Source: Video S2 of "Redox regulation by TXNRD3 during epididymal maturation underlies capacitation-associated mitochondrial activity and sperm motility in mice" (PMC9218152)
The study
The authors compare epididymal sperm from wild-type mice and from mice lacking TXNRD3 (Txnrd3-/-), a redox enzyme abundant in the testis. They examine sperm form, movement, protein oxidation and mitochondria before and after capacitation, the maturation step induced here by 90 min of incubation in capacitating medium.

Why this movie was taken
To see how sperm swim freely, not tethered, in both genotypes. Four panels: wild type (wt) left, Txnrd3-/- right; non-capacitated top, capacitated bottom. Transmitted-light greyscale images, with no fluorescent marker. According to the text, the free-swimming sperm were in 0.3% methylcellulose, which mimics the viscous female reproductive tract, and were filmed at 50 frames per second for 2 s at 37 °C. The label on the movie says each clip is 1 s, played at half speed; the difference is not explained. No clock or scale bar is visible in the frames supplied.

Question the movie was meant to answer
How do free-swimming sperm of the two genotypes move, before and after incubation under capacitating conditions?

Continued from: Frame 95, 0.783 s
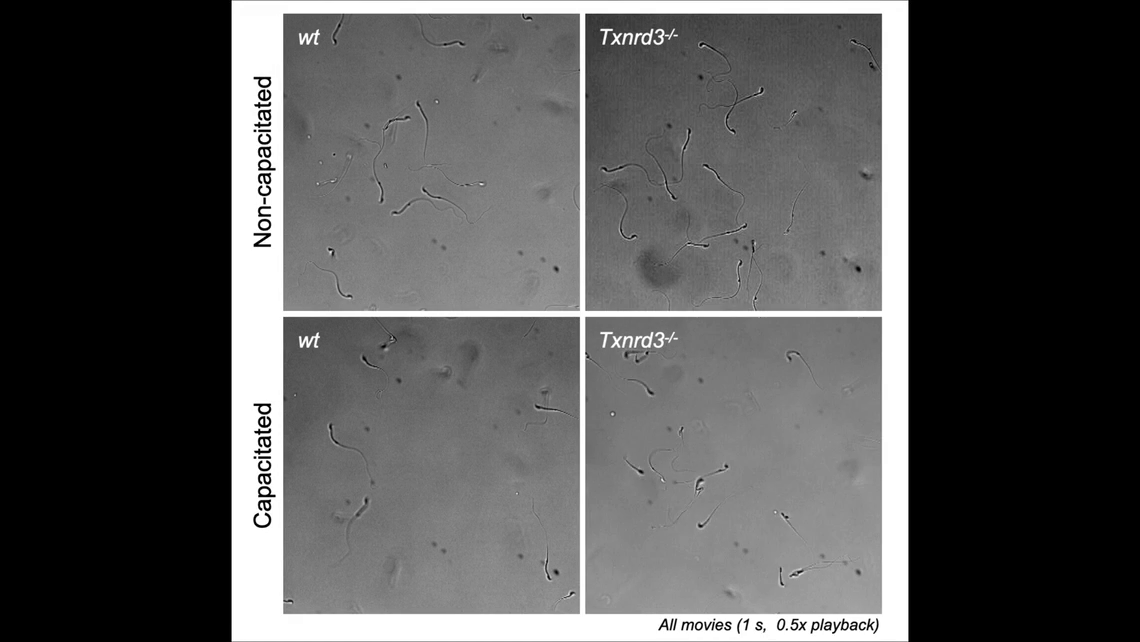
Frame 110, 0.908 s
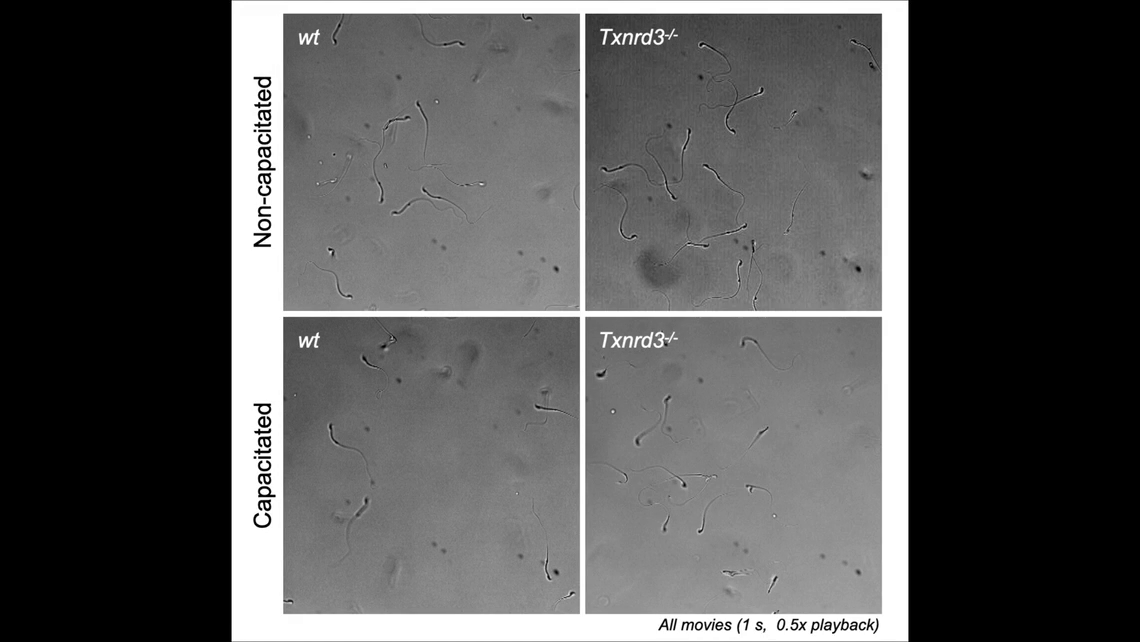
Capacitated Txnrd3-/- sperm now swim as well as bend: without TXNRD3, their dyneins and ATP supply still power deep flagellar waves that move the cells head-first. The upper-right sperm opens and reforms a hook near its head, repeatedly toward the same side, while advancing about half a cell length. A central sperm hooks, straightens, hooks again and travels up and right; a hooked sperm from the right moves up and left by about half a cell length; and an upper-left cell swims downward. The repeated one-sided bending fits an asymmetric, hyperactivated beat like that of capacitated wild type, though calcium entry is not measured here.

The central sperm with a bent anterior end at first holds its place while its flagellum changes shape, then slips slightly to the right, so it is motile and not firmly stuck. It overlaps a second flagellum, which makes its outline hard to read. The cell below it also opens its hook but barely travels, so it is probably tethered.

Most in-focus knockout hooks are therefore passing phases, and some cells clearly progress. Loss of TXNRD3 causes no obvious all-or-none failure here, but subtle differences in speed or bend angle need measurement.

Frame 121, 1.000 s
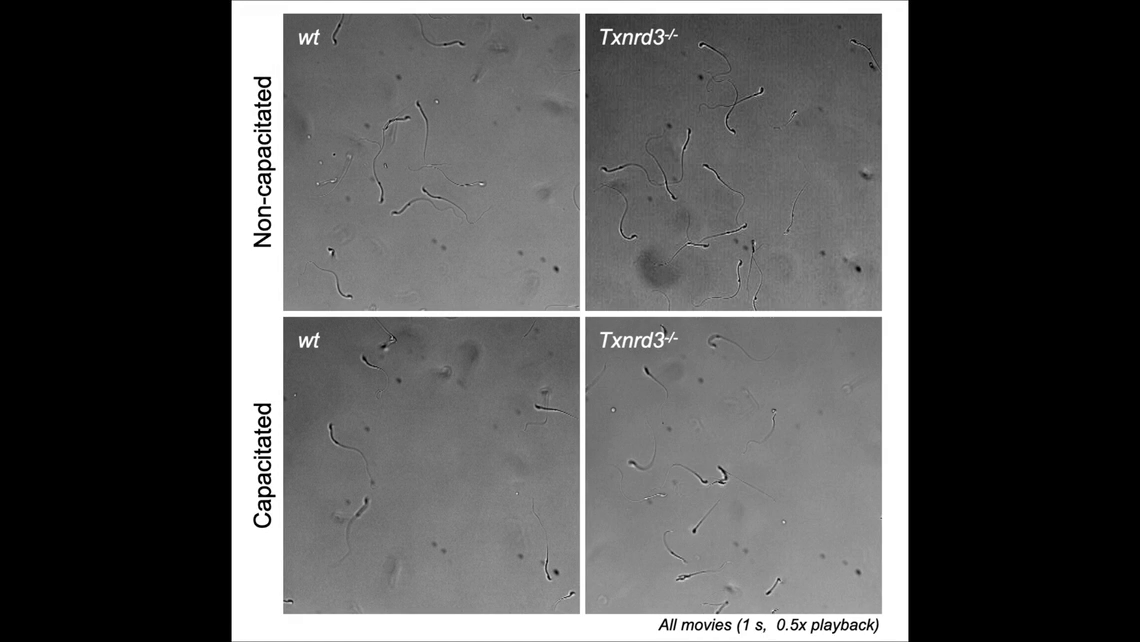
Capacitated Txnrd3-/- sperm sustain deep, repeated bending and turn it into travel, so without TXNRD3 the ATP supply and dyneins last through several beats. The top cell's hook opens into an S and reforms as it advances left by roughly a third of a cell length. The upper-right cell also hooks and straightens repeatedly, while its head moves up and right. Two left-of-centre sperm swim apart, one up and one down; the entrant from the left progresses inward, and the upper-left cell leaves the field.

Near the centre, the hooked sperm from the right keeps advancing leftward by about a third of a cell length until it overlaps the bent central sperm, which shifts only slightly to the right. From there the two outlines merge and cannot be read separately. The cell below does look tethered: its flagellum alternates between curved and straight while its head stays put.

These one-sided bends with progress strengthen the resemblance to capacitated wild type, which makes a gross failure to hyperactivate unlikely, though beat depth and speed are unmeasured. The other panels remain still.

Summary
Each sperm swims by having dyneins burn ATP to slide microtubules, sending bends tailward along a flagellum stiffened by dense fibres. The panels played in turn, 25 images each, so stillness elsewhere says nothing about motility. Non-capacitated wild-type sperm (0.000-0.250 s) swam head-first on curved paths, mostly clockwise as viewed, alternating between C, S and nearly straight shapes. Non-capacitated Txnrd3-/- sperm (about 0.275-0.500 s) swam with similar waves; a crossed pair parted and most free cells turned counterclockwise. Capacitated wild-type sperm (about 0.525-0.750 s) threw deep hooks near the head, which opened and reformed while cells such as the lower-centre one progressed. Capacitated Txnrd3-/- sperm (about 0.775-1.000 s) did likewise: hooks already present in the first image opened, reformed on the same side and accompanied travel. The shift to deep, one-sided bending fits hyperactivation, normally driven by CatSper calcium entry, though calcium was not measured. A few cells in the movie beat with fixed heads, probably stuck to glass.

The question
The movie answers partly. Before capacitation, both genotypes swim with extended, travelling waves; a sharp fold near the head is rare, seen passing in one knockout cell. After incubation, both fold deeply near the head again and again and still progress. TXNRD3 is therefore not required for swimming, nor for a hyperactivation-like change, and the knockout hooks I first suspected were fixed are mostly beat phases. A modest difference is possible: five capacitated wild-type cells that could be followed ended about 0.9-2 cell lengths from their start, against about 0.7-1.2 for seven free knockout cells, with two more knockout cells hardly moving. That is one field each, with cells chosen for being in focus, so it is only a hint. Beat frequency cannot be read, because a knockout hook recurs every two or three images and the real time per image is uncertain; the study's supplement lists 6.6 falling to 4.1 Hz for wild type and 6.0 to 3.1 Hz for the knockout with capacitation, a gap too small to see here.

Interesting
1. Non-capacitated cells turned in opposite majority directions: five of seven wild-type clockwise, nine of eleven knockout counterclockwise. I am fairly sure of the turning, but doubt that genotype causes it. Mouse sperm that do not roll circle clockwise or counterclockwise depending on which cheek of the head faces the surface (PMC4354980), so the fields may differ in resting side or in the surface filmed. Tracking many cells while scoring head side at both surfaces would test it.

2. Capacitated cells of both genotypes show shorter in-focus stretches (the dark front part is about two-thirds as long as before capacitation) and change focus as they move. Capacitation may increase rolling or out-of-plane bending, though focal height could explain it. My confidence is low to moderate; three-dimensional holographic tracking, with CatSper-deficient sperm as a control, would test it.

3. Some swimming cells of both genotypes carry a bead near the end of the midpiece, possibly a cytoplasmic droplet. Droplets normally migrate along the midpiece to its end in the epididymis, where motility begins (PMC4554921), so a bead there need not mean a defect. Its identity is uncertain. Membrane staining or electron microscopy, plus counts by epididymal region and genotype, would test it.

